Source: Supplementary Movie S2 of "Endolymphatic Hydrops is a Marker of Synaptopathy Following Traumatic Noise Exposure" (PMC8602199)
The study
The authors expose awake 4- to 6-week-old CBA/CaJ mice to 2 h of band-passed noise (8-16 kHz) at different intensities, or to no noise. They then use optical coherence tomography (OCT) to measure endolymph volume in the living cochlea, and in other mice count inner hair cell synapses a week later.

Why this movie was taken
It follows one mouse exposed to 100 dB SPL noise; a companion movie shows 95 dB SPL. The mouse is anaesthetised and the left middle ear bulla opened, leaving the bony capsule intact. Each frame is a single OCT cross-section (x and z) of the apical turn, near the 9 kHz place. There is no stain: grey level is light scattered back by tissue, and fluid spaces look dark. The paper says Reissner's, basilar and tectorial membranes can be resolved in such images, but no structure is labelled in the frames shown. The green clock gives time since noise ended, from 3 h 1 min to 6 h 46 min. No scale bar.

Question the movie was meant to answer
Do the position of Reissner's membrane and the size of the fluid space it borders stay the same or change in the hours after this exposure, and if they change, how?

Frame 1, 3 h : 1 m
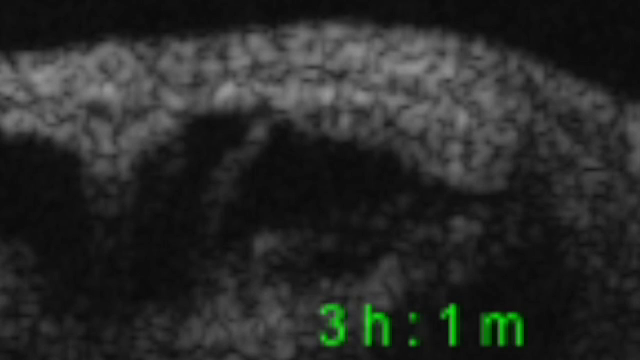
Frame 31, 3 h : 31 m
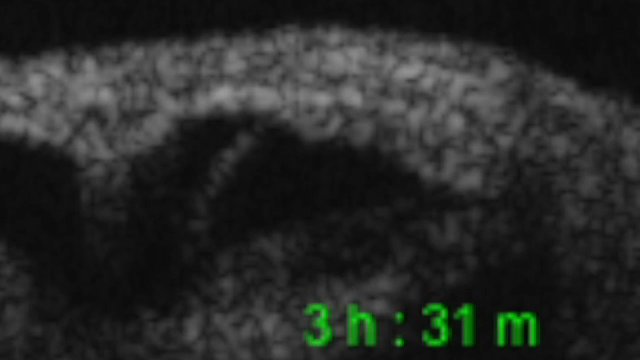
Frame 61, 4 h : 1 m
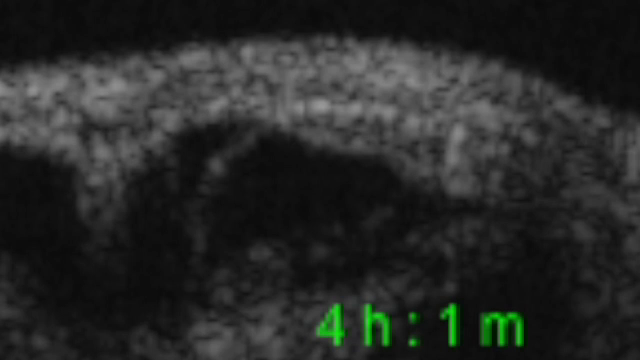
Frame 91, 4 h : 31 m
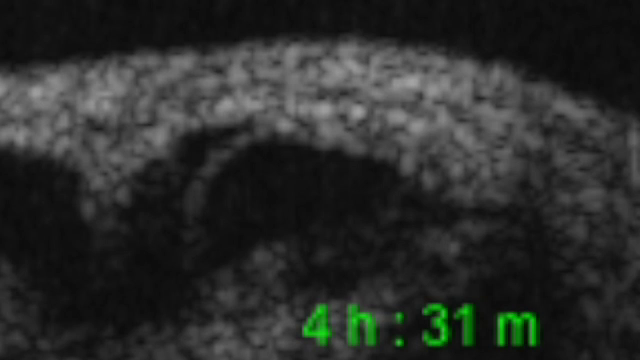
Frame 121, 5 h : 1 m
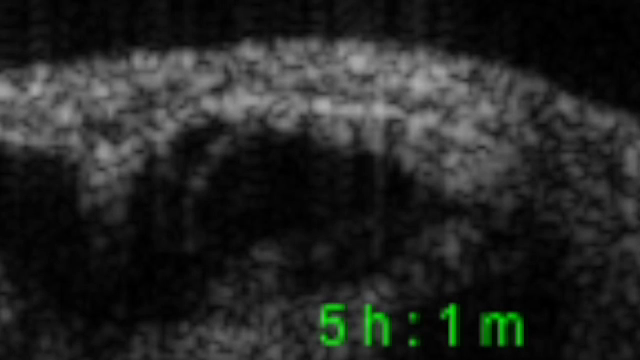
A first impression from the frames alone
Reissner's membrane shifts slowly and cumulatively into scala vestibuli while the bone stays in register. Seen: the sheet lies clearly nearer the spur at 4 h 31 min than at 3 h 1 min, and nearer again by 5 h 7 min, although it wobbles from image to image. Established: this thin, compliant sheet is displaced toward scala vestibuli when endolymph volume rises. Inference: endolymphatic hydrops is still growing 3 to 5 h after 100 dB noise, in contrast to the stable sheet in the 95 dB companion. The movie has no pre-noise image and shows one plane.

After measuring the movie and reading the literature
Inner-ear membrane bulges steadily after loud noise
In one mouse exposed to 100 dB noise, a thin inner-ear membrane bulged steadily outward from about 3 to 5.4 hours afterwards while the bone stayed put, as the source paper itself reports.

What cannot be settled from this movie comes first: it has one mouse, one plane, no pre-noise image and no unexposed companion. Volume and cause therefore rest on the paper's own group data.

Reissner's membrane separates the endolymph of scala media from the perilymph of scala vestibuli. The first reader saw it creep toward the bony spur after 100 dB noise and inferred that hydrops was still growing. Both parts hold up, and both are already in the source paper.

The movie holds 76 distinct images. With every image registered to bone, the middle of the membrane moved about 40 px toward the spur, against 7-8 px of image-to-image scatter, at -17.4 px/h until about 5 h 7 min. A second tracker that ignores brightness and contrast found 38.7 px and -16.6 px/h, and a planted drift in the companion movie was recovered at nearly its true rate. The spur's left edge and the limbus varied by about 4 px; the spur's right edge and one roof point moved about 4 px. The space on the membrane's right widened.

The main rival is a slow slide of the imaging plane along the duct. Bone texture does change: correlation with the first block falls to 0.17 here. It falls to 0.26 in the 95 dB companion, where the membrane stays still. That makes plane drift unlikely but does not exclude it, because the two mice may have slipped differently.

The paper states that 100 dB mice showed progressive bulging of the membrane and cites this movie. Endolymph volume rose 24.6% between 3 and 7 h (n=3), with no rise in unexposed mice under the same anaesthesia or in mice given 80-95 dB. At 3 h the difference from controls was not significant. Hypertonic saline reduced the swelling by 7 h. The first reader's proposed checks, apart from pre-noise imaging, were thus largely done by the authors. A guinea-pig study also watched this membrane distend live by OCT, after a different trigger.

One detail goes beyond the text. The middle of the membrane nearly stops at about 5 h 26 min, while near the bone roof it ends some 44 px closer to the spur than at first. It may be flattening against the roof; that is inference. My threshold area and the paper's mean volume both keep rising late, which speaks against swelling having stopped. One animal makes this a lead only.

Verdict: real, correctly interpreted, and the paper's own stated result for this movie. Interest is low.

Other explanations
Slow drift of the imaging plane along the cochlea, ~5%. For: bone texture correlation with the first block falls to 0.17 and some bone edges move ~4 px. Against: it falls to 0.26 in the 95 dB movie, already 0.27 by mid-movie, without movement of the sheet. This does not exclude it, since drift direction and local anatomy may differ between mice. Display or contrast artefact, <1%: rank-equalised tracking gives the same shift, and mean grey level is constant at ~40-41 while most of the shift occurs. Anaesthesia, opened bulla or head position, ~2%: unexposed and 80-95 dB mice imaged in the same way did not change. Loss of perilymph rather than gain of endolymph could not be tested here.

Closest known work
PMC8602199 (opened): the source; same finding and same movie, with volumes and controls. PMC7378199 (opened by keyword): live OCT in guinea pigs shows Reissner's membrane distending and scala media area rising, significant from 90 min after desmopressin following endolymphatic-sac cautery; same kind of readout, different species and trigger. Kim et al. 2018a (OCT hydrops after blast in mice) is cited by the source; my searches did not find it and I did not open it. Left as new: only the finer timing in one mouse, including a late near-stop of the mid-membrane.

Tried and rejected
The row-160 track was unreliable because the tracker jumped to bone or faint texture. No conversion to micrometres: the movie has no scale bar. Partial-window area (x<300) gave +60%, rejected as a volume estimate because it omits most of scala media. Late gain in threshold area was discounted because contrast changes then. Tracking was automatic; no human blind tracing was done. One guessed paper id was an unrelated liver paper.

